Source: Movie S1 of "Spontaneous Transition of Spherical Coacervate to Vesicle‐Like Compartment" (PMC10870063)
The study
The authors work in vitro, without cells, with two purified recombinant proteins made in E. coli. GG1234 is a synthetic acidic, largely disordered protein inspired by shell matrix proteins; in acidic salt solution it separates by itself into protein-rich droplets (simple coacervates). bhBMP-2 is human bone morphogenetic protein 2 with an added histidine-rich N-terminal sequence, and is relatively positively charged. They test how the two proteins condense together, using microscopy, charge measurements and simulations.

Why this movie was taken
It follows a sample of GG1234 simple coacervates after dissolved bhBMP-2 is added. It is a single-panel greyscale light microscopy view with no fluorescent marker; the paper's morphology imaging used phase contrast. The conditions are not given for the movie; related experiments used 2 mg/mL of each protein in 60 mM sodium acetate, pH 3.4. No clock or scale bar is visible in the two frames checked, and the frame interval and the moment of addition are not stated.

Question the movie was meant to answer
What, if anything, happens to the appearance, size and number of the condensates over time after bhBMP-2 is added?

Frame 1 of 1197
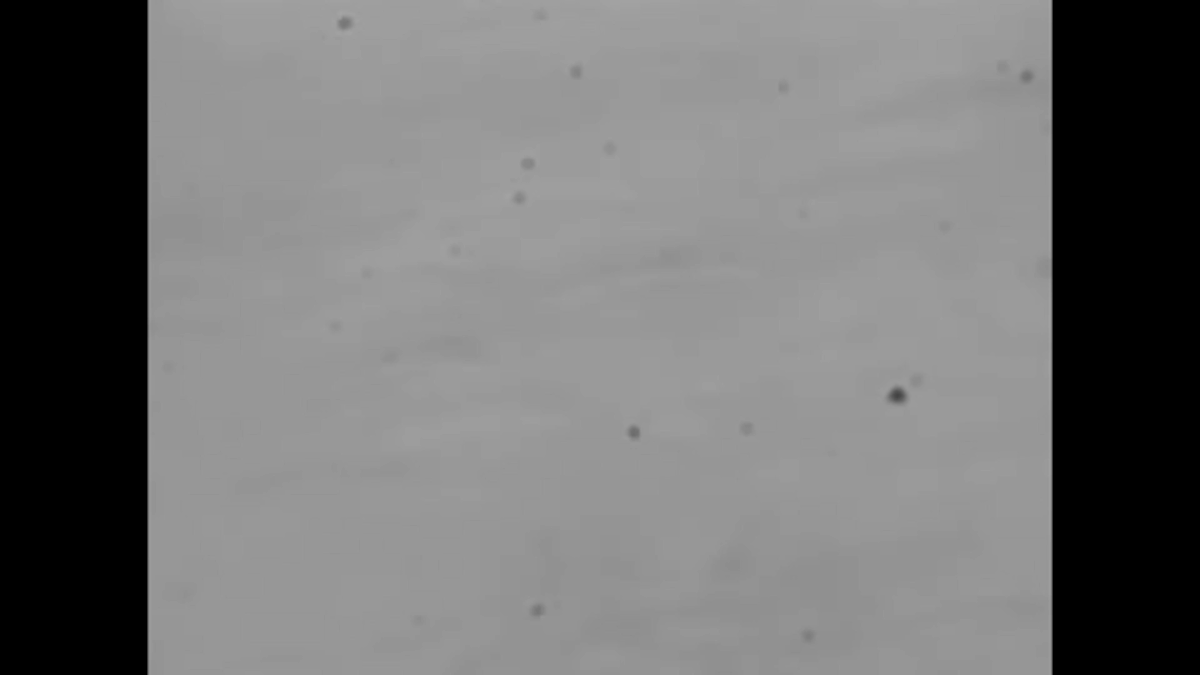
The system is a protein solution poised to separate into two liquid phases, with no cells involved. GG1234, an acidic and largely disordered protein, condenses with itself in acidic salt solution. Near pH 3.4, if this movie used the related conditions, many of its carboxylates would be protonated, so its chains probably repel each other less and can hold together through many weak, reversible contacts. The resulting droplets should coexist with dilute protein, exchanging molecules and fusing when they meet. bhBMP-2 is a folded growth factor whose added histidine-rich tail is expected to be protonated at this pH. The experiment asks whether this more positive partner enters the GG1234 droplets, coats them, dissolves them or draws remaining GG1234 into new mixed condensates.

At this point no GG1234 droplet can be identified with confidence. Protein-rich droplets are visible unlabelled because they refract light differently from the surrounding solution, but the couple of dozen small dark bodies scattered through the field could equally be debris on the glass or in the light path, and one frame cannot separate these. The darkest could be an aggregate. Faint streaks may mark incomplete mixing, but nothing yet shows whether bhBMP-2 has arrived.

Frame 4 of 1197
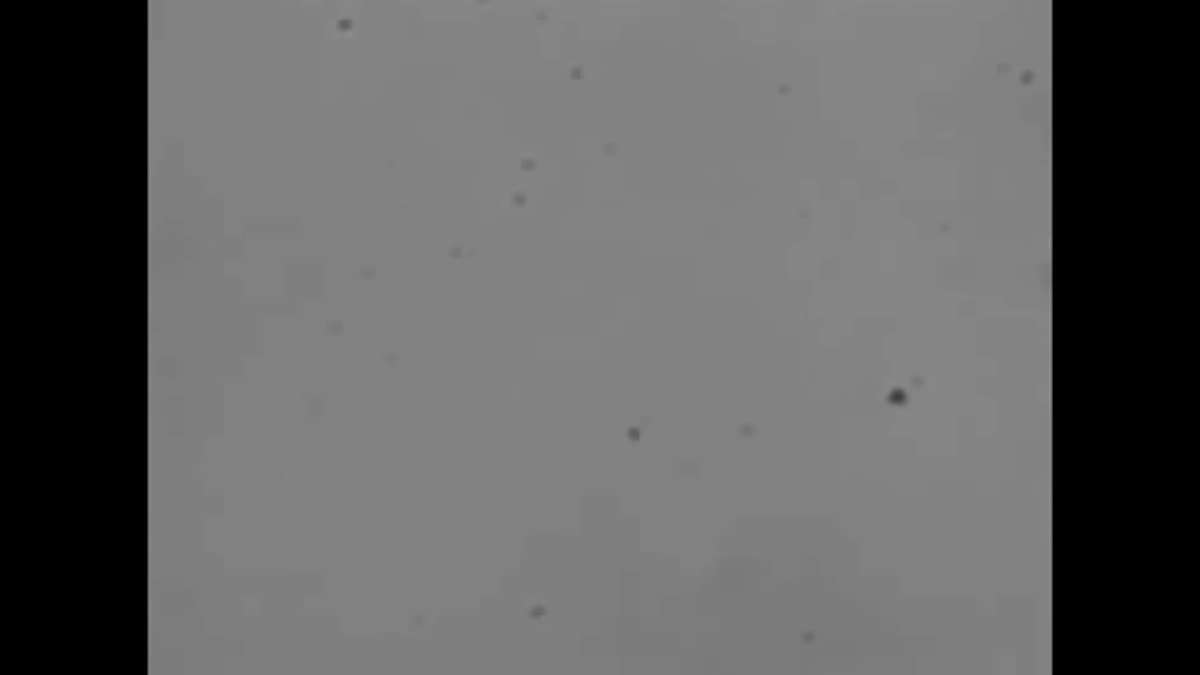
The condensates do not visibly respond over these few frames, but the fluid around them becomes more uniform. The faint streaks have gone by frame 3. They were probably refractive-index gradients between streams of unequal protein or salt, which flow and mixing can erase quickly, although the recording's compression may also have smoothed them away.

The small dark bodies keep their number, size and spacing, with no fusion or dissolution. They also show no independent drift, whereas small droplets suspended in moving liquid should be carried along or jostled. They are therefore more probably aggregates stuck to the glass, or simply specks in the light path, than free coacervates.

The dilute phase also darkens almost evenly. Many new condensates too small to resolve could scatter light and cause this, but a change in lighting or exposure would look the same. bhBMP-2's arrival therefore remains unproven.

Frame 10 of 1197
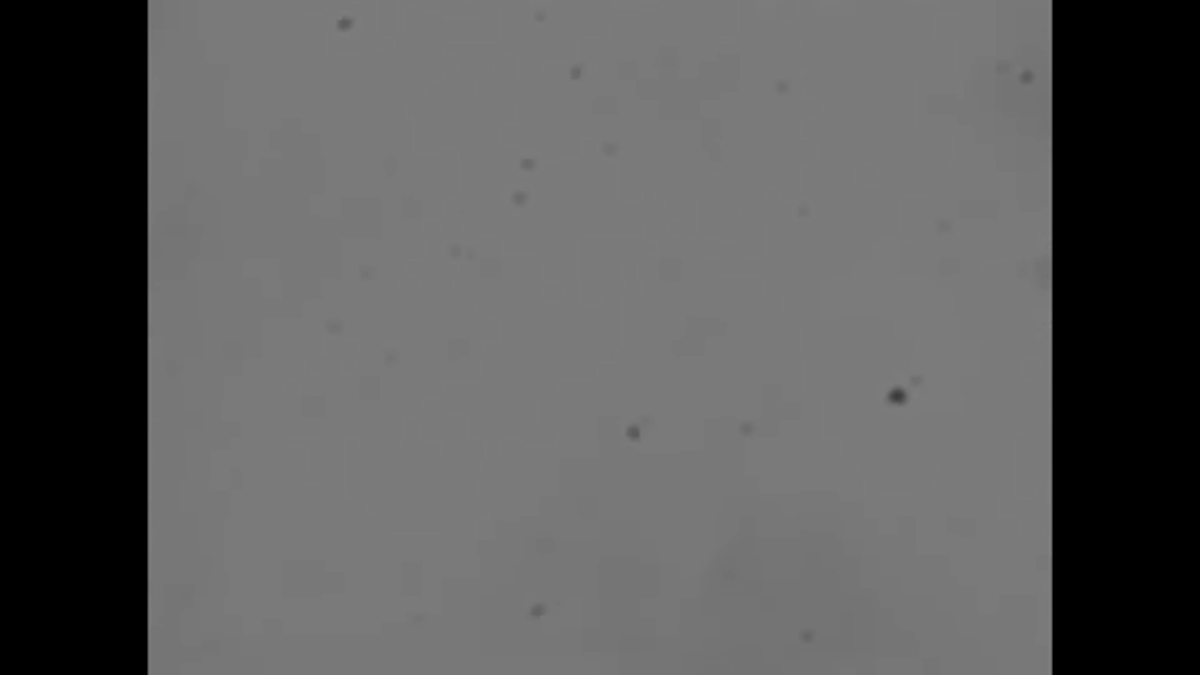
The system shows no resolvable condensation over this interval: no new droplets appear, and the existing dark bodies neither swell, fuse nor dissolve. Each keeps its place relative to its neighbours, including the faint body beside the darkest one, which further supports the view that they are stuck to a surface or are specks in the light path rather than free coacervates.

The protein solution does look darker again, but the drop comes almost all at once, between frames 7 and 8, while the bodies stay equally sharp. Nucleating protein clusters below the resolution limit could raise turbidity and dim the transmitted light, as often happens before droplets grow large enough to see. However, the step may reflect a video-compression refresh or an exposure change, so its timing cannot be read as condensation kinetics. Diffuse shading near the edges is equally ambiguous. If bhBMP-2 is already mixing with GG1234, any response remains hidden at this scale.

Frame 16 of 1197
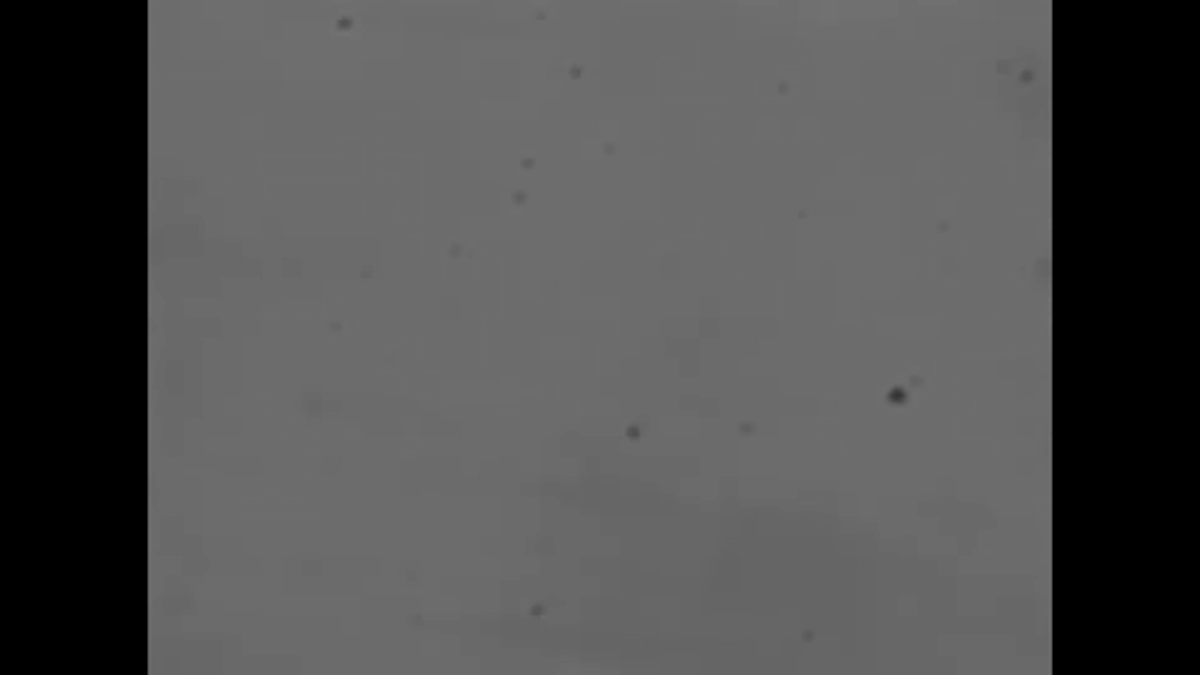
The proteins show no resolvable phase change over this interval, and the case for hidden condensation is now weaker. The solution darkens through frames 11 and 12, is brighter by frame 15 than it was at frame 10, then darkens again at once. Growing GG1234 or mixed GG1234-bhBMP-2 clusters should make turbidity build up and persist, not reverse this fast across the whole field. I therefore correct my earlier suggestion: the darkening in frames 4 to 10 is better explained by fluctuating illumination or exposure than by nucleation.

The existing dark bodies neither fuse nor grow, and they keep their positions, as expected if they are attached to the glass or lie in the light path. Faint, broad bands below the darkest body in frame 16 could be streams of unequal protein or salt passing through, but they are too weak and brief to show that bhBMP-2 has arrived.

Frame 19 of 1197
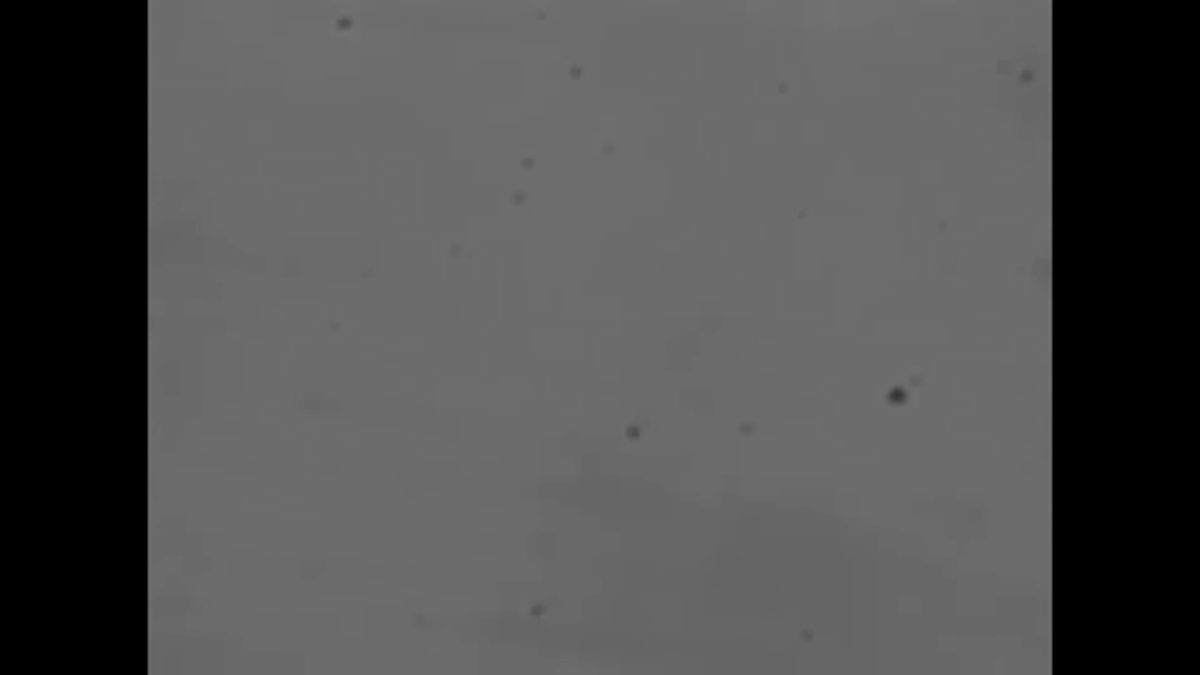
The proteins show no visible response over these three frames: no new condensate appears, and the dark bodies neither fuse, grow nor dissolve. The solution also keeps nearly the same brightness, so nothing suggests that turbidity is building up from small GG1234 or mixed GG1234-bhBMP-2 clusters.

The faint, broad bands below the darkest body are still there, with almost the same outline. This corrects my last note, which called them brief and suggested streams passing through: a moving stream of unequal protein or salt should shift or blur, unless the flow is very slow compared with the unknown frame interval. They are more probably out-of-focus material or uneven illumination, made patchy by compression. The movie therefore still gives no sign that bhBMP-2 has reached this field, and the quiet state serves mainly as a baseline for judging any later condensation.

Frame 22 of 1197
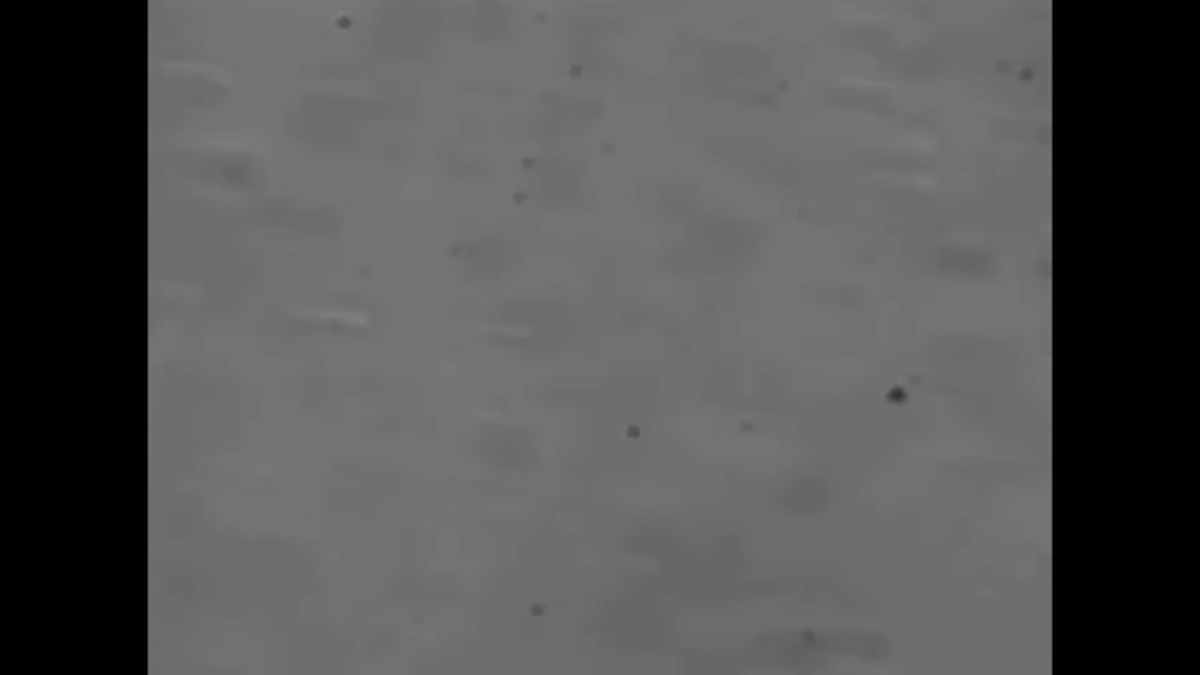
The liquid now appears to be flowing and carrying material past the attached bodies. Soft dark patches and short, bright-edged streaks appear across the field at frame 20, most of them elongated in nearly the same direction. Free GG1234 coacervates or small clusters, out of focus and smeared by motion during the exposure, would look like this; streams of unequal protein or salt could too. The small dark bodies stay sharp and in place amid the streaks, strengthening the view that they are stuck to the glass or lie in the light path.

The streaks appear in a single frame and barely move through frame 22, so their onset probably reflects a compression refresh rather than sudden condensation. My earlier quiet baseline is therefore less secure: compression may have hidden flowing material, including the streaks that vanished after frame 1. The flow could come from adding bhBMP-2, but nothing here shows that it has reached or altered the condensates.

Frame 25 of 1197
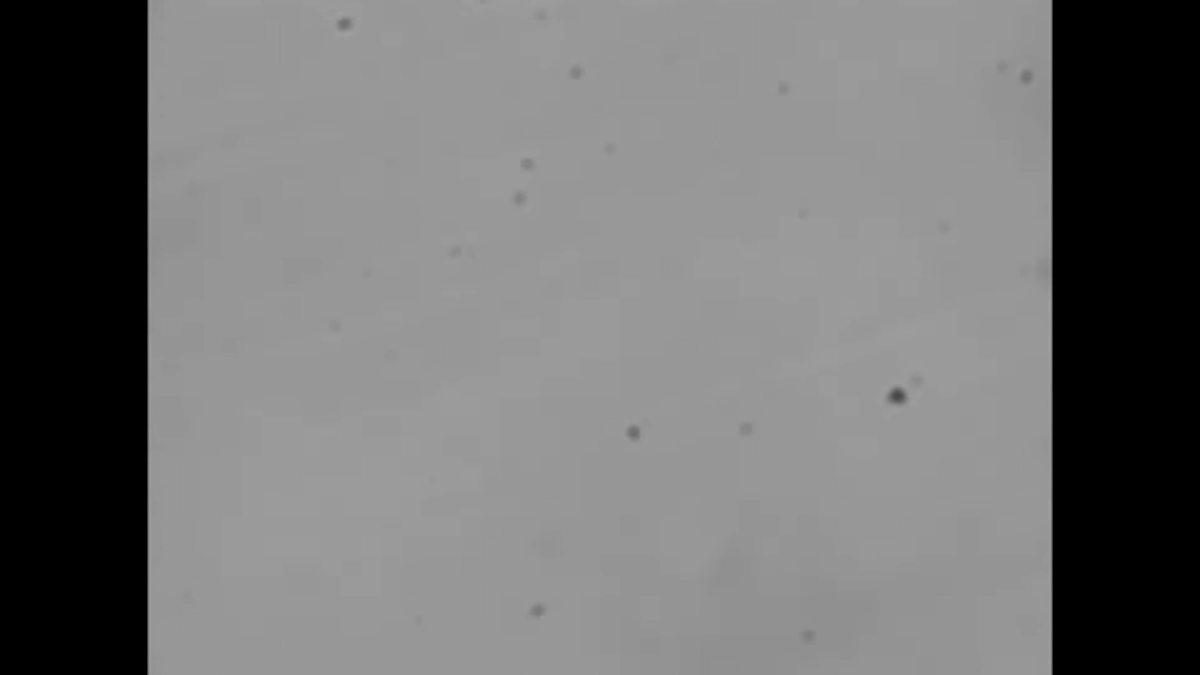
The proteins leave no lasting change behind the streaks: whatever produced them is gone by frame 23, and the same small bodies remain in place, neither fused, swollen nor dissolved. Condensates forming from GG1234 and bhBMP-2 would be expected to persist, coarsen or settle, so this clean disappearance argues against new phase separation in the field. Free droplets or protein-rich streams probably swept through quickly, with compression holding their smeared image for a few frames. I therefore soften my last note: the streaks suggest a brief passage of material at most, not continuing flow.

The solution then brightens almost evenly at frame 24, one frame after the streaks vanish. Dissolving clusters could clear a turbid solution, but one abrupt step across the whole field fits the earlier illumination or exposure changes better. The faint bodies now stand out more clearly against it, which does not make them new droplets. bhBMP-2's arrival is still not shown.

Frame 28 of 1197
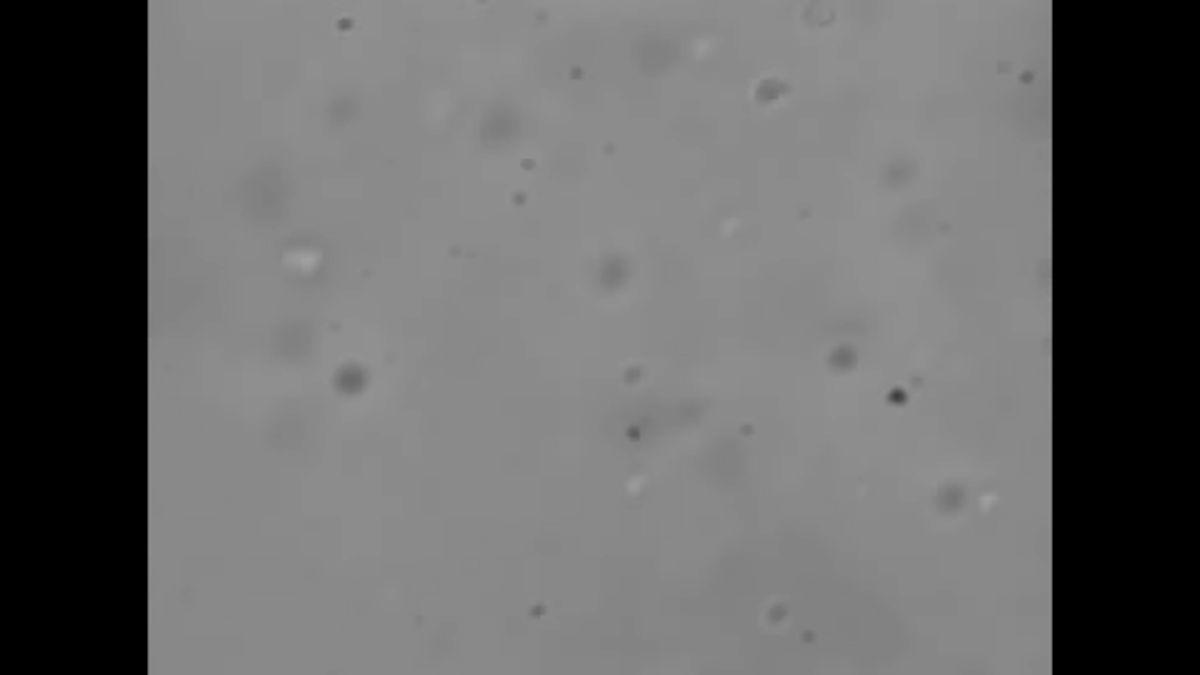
The sample now clearly contains free condensed protein: about twenty rounded bodies, most larger than the fixed specks, come into view by frame 28. They are probably GG1234 coacervates suspended at different depths, since some are compact and dark, others broad and faint, and a few bright, as refractive droplets can look on either side of focus. Interfacial tension would keep such liquid droplets round. The irregular body in the upper field overlaps a fixed speck, so it is not evidence of fusion.

Frame 27 shows only faint curved edges, perhaps droplets smeared by motion. Nucleation and growth to this size in one frame is unlikely, though the frame interval is unknown; flow, refocusing or a compression refresh could have revealed existing droplets. The quiet frames I described therefore did not show a droplet-free sample. The specks stay fixed and sharp, supporting glass or light-path debris. Whether these droplets contain bhBMP-2 cannot be told.

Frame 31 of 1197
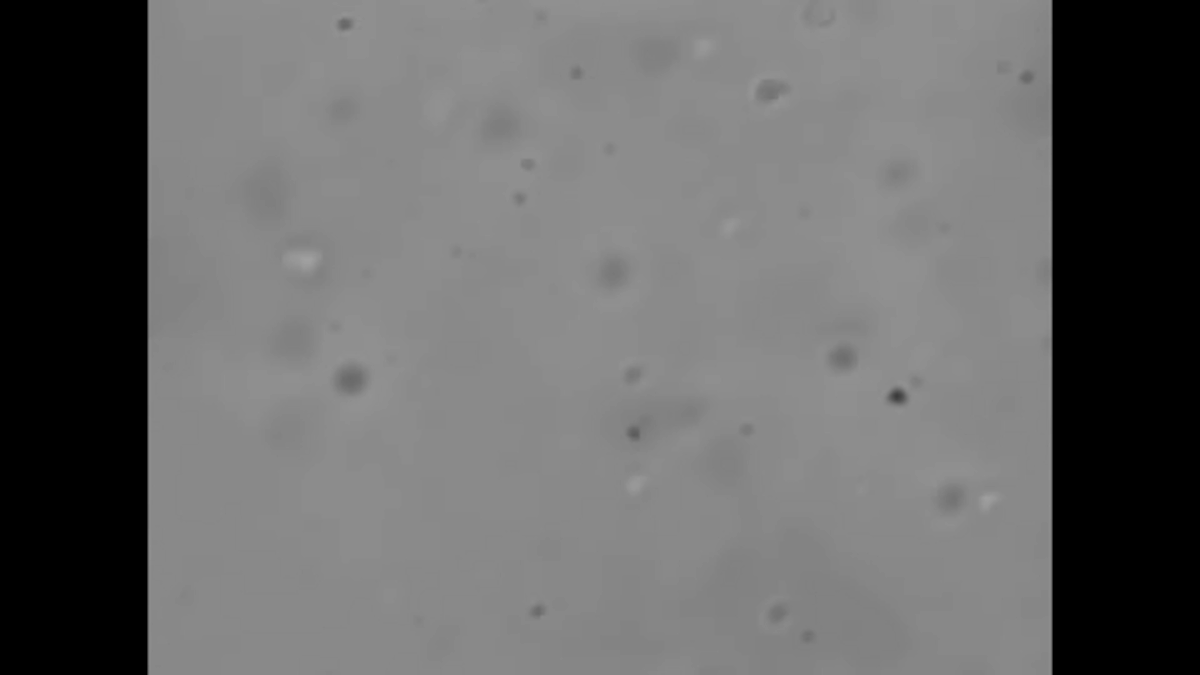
The condensed protein does not visibly change over these three frames: the rounded bodies keep their size, contrast and position, and none fuses, dissolves or newly appears. The pale and blurred bodies, which I took to be GG1234 coacervates above or below the focal plane, hold still as firmly as the small fixed specks do.

This stillness sits awkwardly with their abrupt arrival, because droplets swept in by flow should keep drifting, and freely suspended ones should at least jitter. The flow may have stopped, the frames may be too closely spaced to show movement, or compression may be repeating one stored image. My last note was therefore too sure in calling the bodies free; they are probably droplets, but their mobility is untested. With neither swelling nor dissolution visible, nothing here shows that bhBMP-2 is acting on them, though so short an interval cannot exclude slow uptake.

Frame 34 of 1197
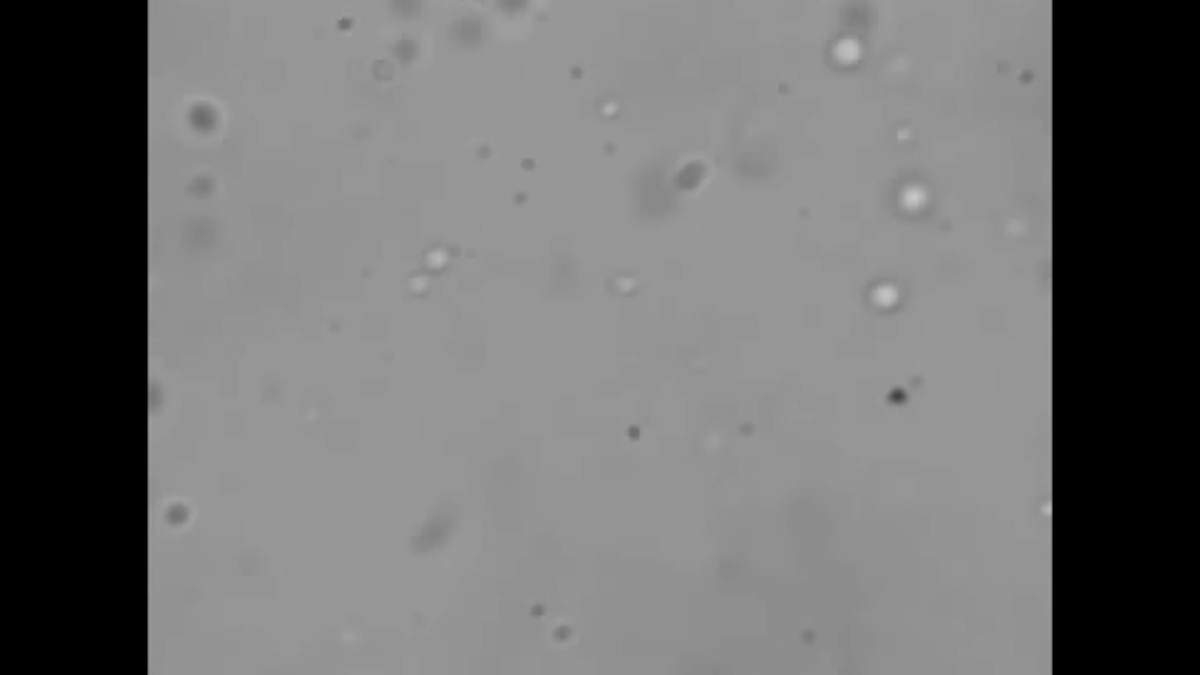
The condensed protein is mobile: between frames 31 and 32 the set of larger rounded bodies is replaced by another in different places, while the small fixed specks stay put. Flow or a shift of the sample probably brought in other GG1234 coacervates, since so many dissolving and re-forming at once is unlikely. The new bodies then hold still through frame 34, as the last set did after frame 28, so I now think the stillness mostly reflects a repeated stored image rather than trapped droplets.

Several droplets are now bright and round with dark rims, but dark ones lie among them, so the difference probably reflects depth of focus rather than bhBMP-2 uptake. An elongated body in the upper field could be two droplets overlapping or fusing, or one deformed or blurred by motion. Because individual droplets cannot be followed across the replacement, neither growth nor dissolution can be judged.

